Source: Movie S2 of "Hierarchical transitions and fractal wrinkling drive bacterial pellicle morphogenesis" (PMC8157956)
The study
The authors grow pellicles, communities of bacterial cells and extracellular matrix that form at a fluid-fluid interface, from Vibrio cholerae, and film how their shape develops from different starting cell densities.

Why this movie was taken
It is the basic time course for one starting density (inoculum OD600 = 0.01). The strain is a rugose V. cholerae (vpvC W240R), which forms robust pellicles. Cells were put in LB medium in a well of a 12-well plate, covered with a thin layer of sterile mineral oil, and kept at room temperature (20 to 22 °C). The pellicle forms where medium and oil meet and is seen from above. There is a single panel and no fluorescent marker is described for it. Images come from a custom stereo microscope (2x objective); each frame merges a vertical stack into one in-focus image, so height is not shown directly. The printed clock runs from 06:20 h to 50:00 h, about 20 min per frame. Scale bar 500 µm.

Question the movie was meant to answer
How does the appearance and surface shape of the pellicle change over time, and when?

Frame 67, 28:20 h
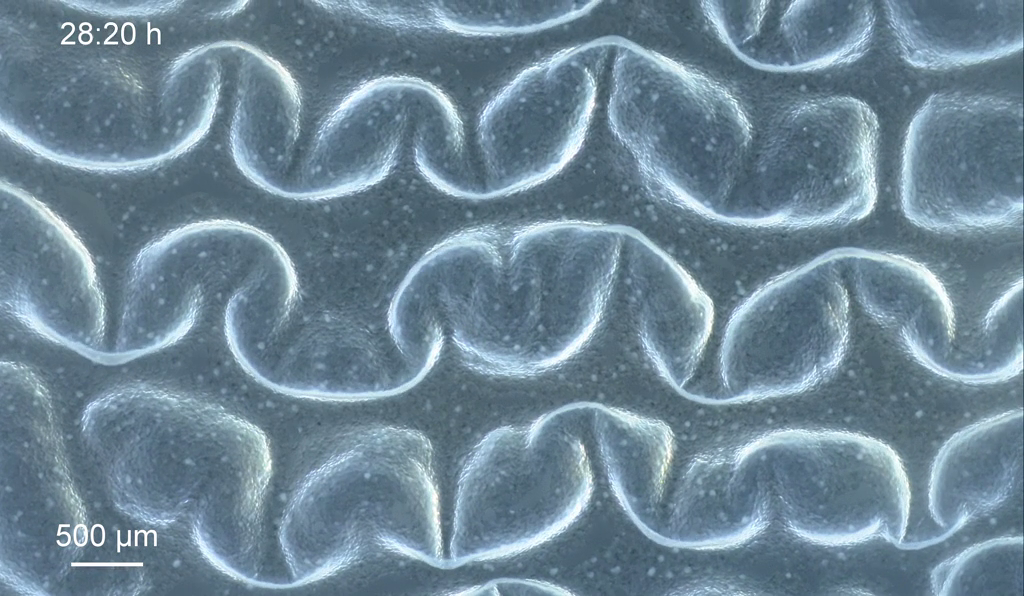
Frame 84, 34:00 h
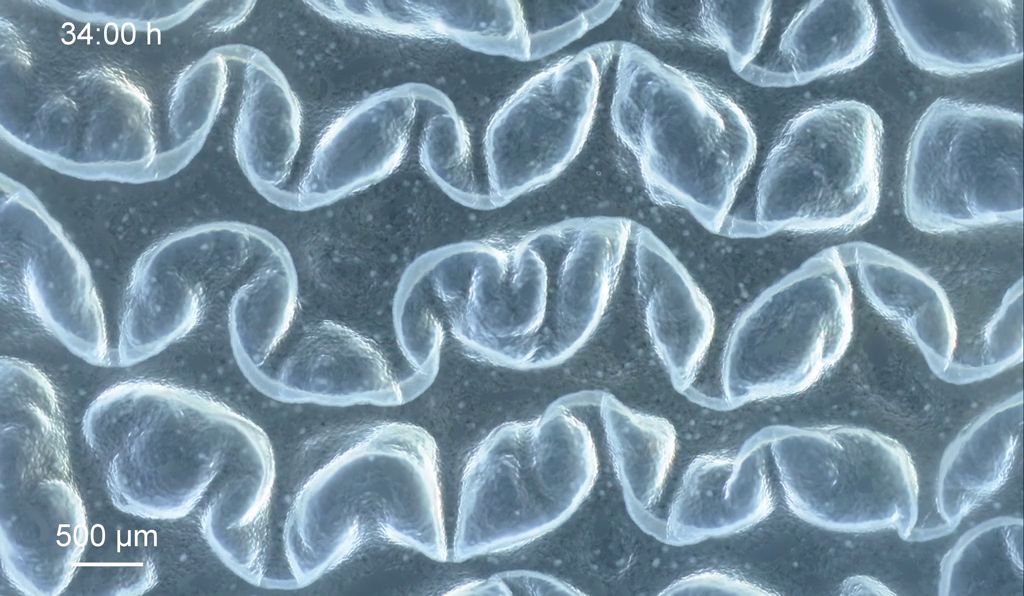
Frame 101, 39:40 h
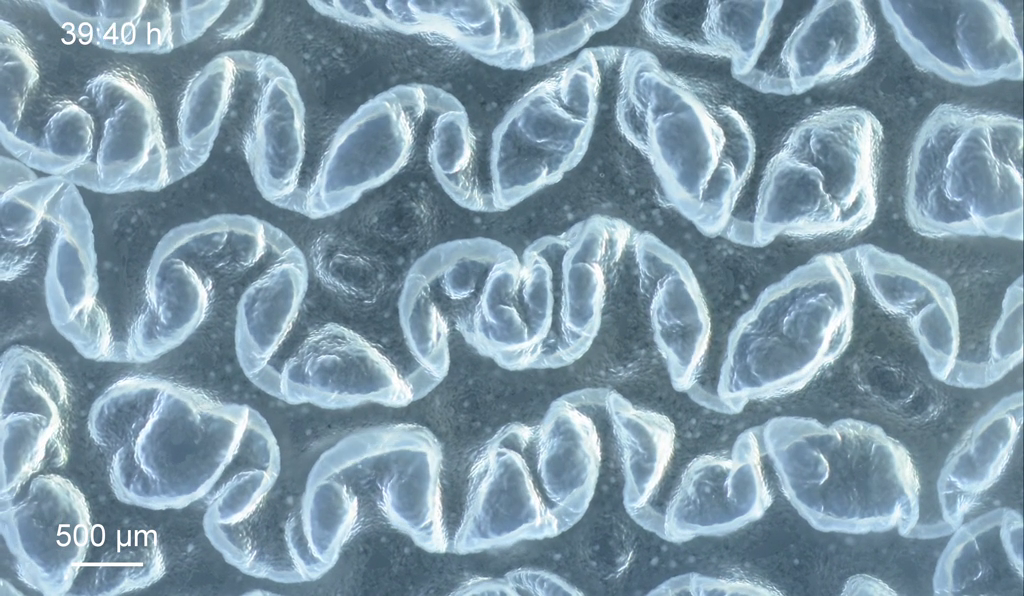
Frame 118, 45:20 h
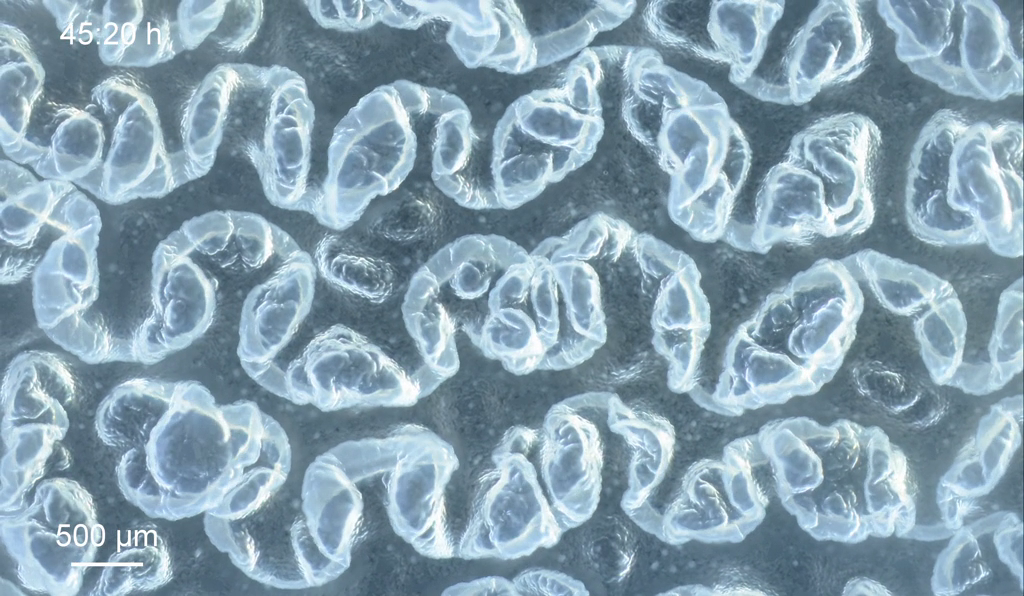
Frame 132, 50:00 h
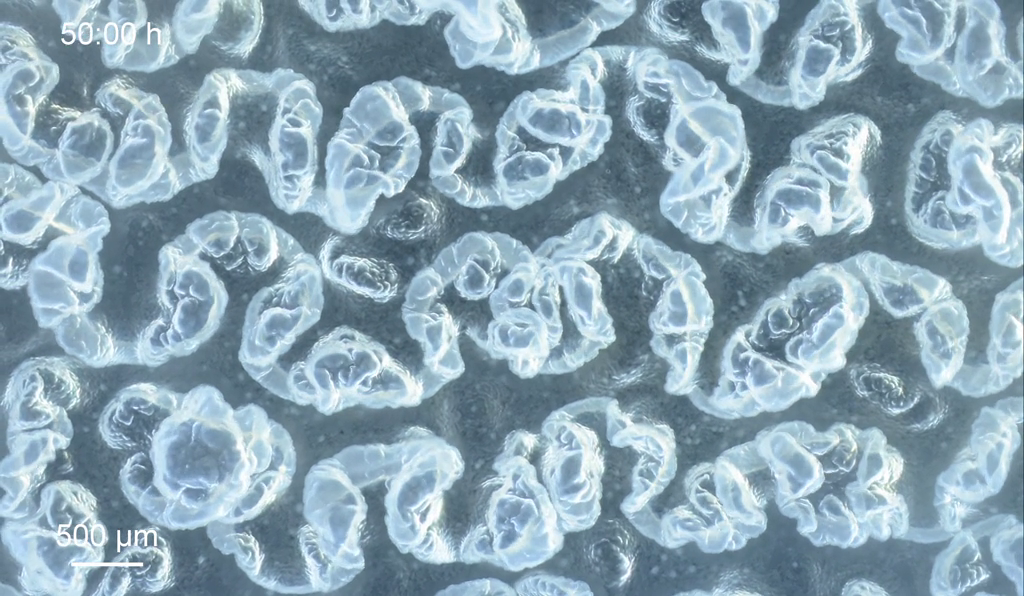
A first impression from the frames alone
One sheet splits into two lasting states: folded film keeps gaining material, while the neighbouring strips look almost arrested. At 23:40 h pockets and strips have similar texture, brightness and visible founder clusters. By about 28 to 34 h the pockets are paler and hazier and their clusters fade. Strip clusters stay recognisable, with little visible change in size or spacing, to about 50 h, while the pockets crumple repeatedly. This is more than folds relieving stress nearby, because the sheet itself appears to diverge in optical density or thickness. Inference: the first buckling may move film into a better or worse supply of oxygen or nutrients, so folded regions grow more and fold again, a feedback from shape to growth. Alternatives are film drawn from the strips into the folds, or simply more overlapping layers and light scatter in the folds.

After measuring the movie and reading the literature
Folded parts of bacterial film outgrow flat parts
After a floating sheet of cholera bacteria buckles, the film in the bulging pockets spreads about 30% in each direction in under 8 hours, while the flat strips between them spread about 6% and then on average stop, although both had spread about alike before.

A Vibrio cholerae pellicle grows as a flat sheet under oil until it buckles. The first reader saw the buckled sheet divide into pockets that go on crumpling and strips that look frozen. What cannot be tested here should come first: there is no growth reporter, oxygen reading or layer thickness, so the cause stays open. The unequal expansion itself is real and large.

Microcolonies keep their places in the film (Fig. 4), so distances between neighbours report how much film lies between them. For nine hours before buckling, future pocket and future strip film spread about equally, 1.050 and 1.070 fold in length. From 23:40 to 31:20 h pocket film spread 1.31 fold and strip film 1.06 fold; counting only pairs within one pocket gives 1.285 against 1.051. All 12 outlined pockets exceeded the strip value by f61, but only 7 of 12 at f53. Tracks confirmed by dense flow agree, although about a third of tracks were not confirmed to 3 px. Strip spacing then stayed flat on average to 50 h (0.99). A second pellicle, from a tenfold lower inoculum, gave 1.058 and 1.066 before, then 1.176 and 1.046, with slightly overlapping quartiles.

Three corrections follow. Strips do not stop at the first fold but slow until about 31 h, and a few wide areas later raise new bumps. Clusters fade in both regions to f76. Brightness is confounded with tilt and overlapping layers, so it does not show thickness.

Film drawn in from strips cannot by itself push marks within a pocket apart, although folds do encroach: of 73 strip clusters, 12 ended on bright fold and 11 were lost. Ballooning is unlikely because the pocket film brightens and then crinkles, a sign of surplus area. Growth is the best reading, but inferred.

Oxygen limits growth under oil according to the paper, and pockets stand about 0.5 mm from the strips, apparently toward the oil; domes may be better supplied and starve the troughs. A mechanical effect, with free domes able to expand and strips still held, fits equally well. Pockets were outlined after they formed, which may overstate the effect.

The paper speculates that fractal folding speeds growth and attributes it to heterogeneous growth in the initial film, but its text, five figures and SI text do not compare regions. Five searches found no such comparison. A growth reporter with optical sections at several oil depths would decide.

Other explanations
1. Mechanical feedback with equal supply: free domes can add area, strips stay confined. Fits the timing as well as supply does. About 35%. Would predict thicker strips; thickness was not measured, and strip luminance does rise slightly (96 to 107, f45-f76).
2. Passive stretch or inflation of pockets: should thin and tighten the film; it brightens and crinkles instead. About 15%; viscous stretch early on is not excluded.
3. Film drawn from strips into folds: partly real at the edges. Of 73 strip clusters at f68, 50 reached f132 on dark strip, 12 ended on bright fold, 11 were lost, and strip rows converge by up to about 8% in y. Overhang, transfer and tracking error are not separated. Cannot by itself spread marks inside a pocket. Under 10% as main source.
4. Overlapping layers and scatter: probably explains much of the late brightness and haze, not the spacing.
5. Pre-existing faster film: not seen at f18-f45 (1.050 vs 1.070, S3 1.058 vs 1.066).
6. Artefact or selection: uniform drift cancels in pair distances; a 0.5 mm height difference cannot plausibly magnify by 25%. But pockets were outlined after they formed, tracks ending on bright rims were filtered out, and no blind outlining was done, so the size of the effect may be overstated.

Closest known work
Nearest paper opened: PMC8157956 (the source, text read in full): same pellicles, fold sequence, preserved microcolony layout, speculation on growth benefit. Left as new: regional expansion measured from film marks, equal before buckling and divergent after.
PMC9561665 (opened by keyword only): V. cholerae pellicle wrinkling, matrix proteins and quorum sensing; the passages returned do not compare folded and flat film; most of it was not read.
PMC7798475 (abstract only): P. aeruginosa wrinkles increase oxygen access; same supply idea, different system, no film tracking in the abstract.
PMC6453567 (abstract only): wrinkling and delamination in V. cholerae biofilms.
PMC6510852 (abstract only): growing rod with heterogeneous stiffness, adhesion or growth; imposed heterogeneity alters buckled shape, the reverse direction.
Searches; open papers, titles and abstracts only.

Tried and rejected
The first tracker snapped to rims and was not used; pocket measures stop at f76-84 for that reason, so continued pocket growth to f132 is seen only as crumpling, not measured. The brightness-threshold strip area (0.86 to 0.28) counts pockets as strip at f53 and is not used. A check gave no output and was repeated as a check. Brightness as thickness was rejected. S1 gives relative focus only. The pre-buckling dense-flow map (f25->f53) is spoilt by edge, text and fold artefacts. Measurements against the reading: strip slightly faster before buckling; 5 of 12 pockets not ahead at f53; contrast loss in both regions; overlapping quartiles in S3; 12 of 73 strip clusters on folds and 11 lost; new bumps in strips; 36% of tracks off by 3 px or more from dense flow.

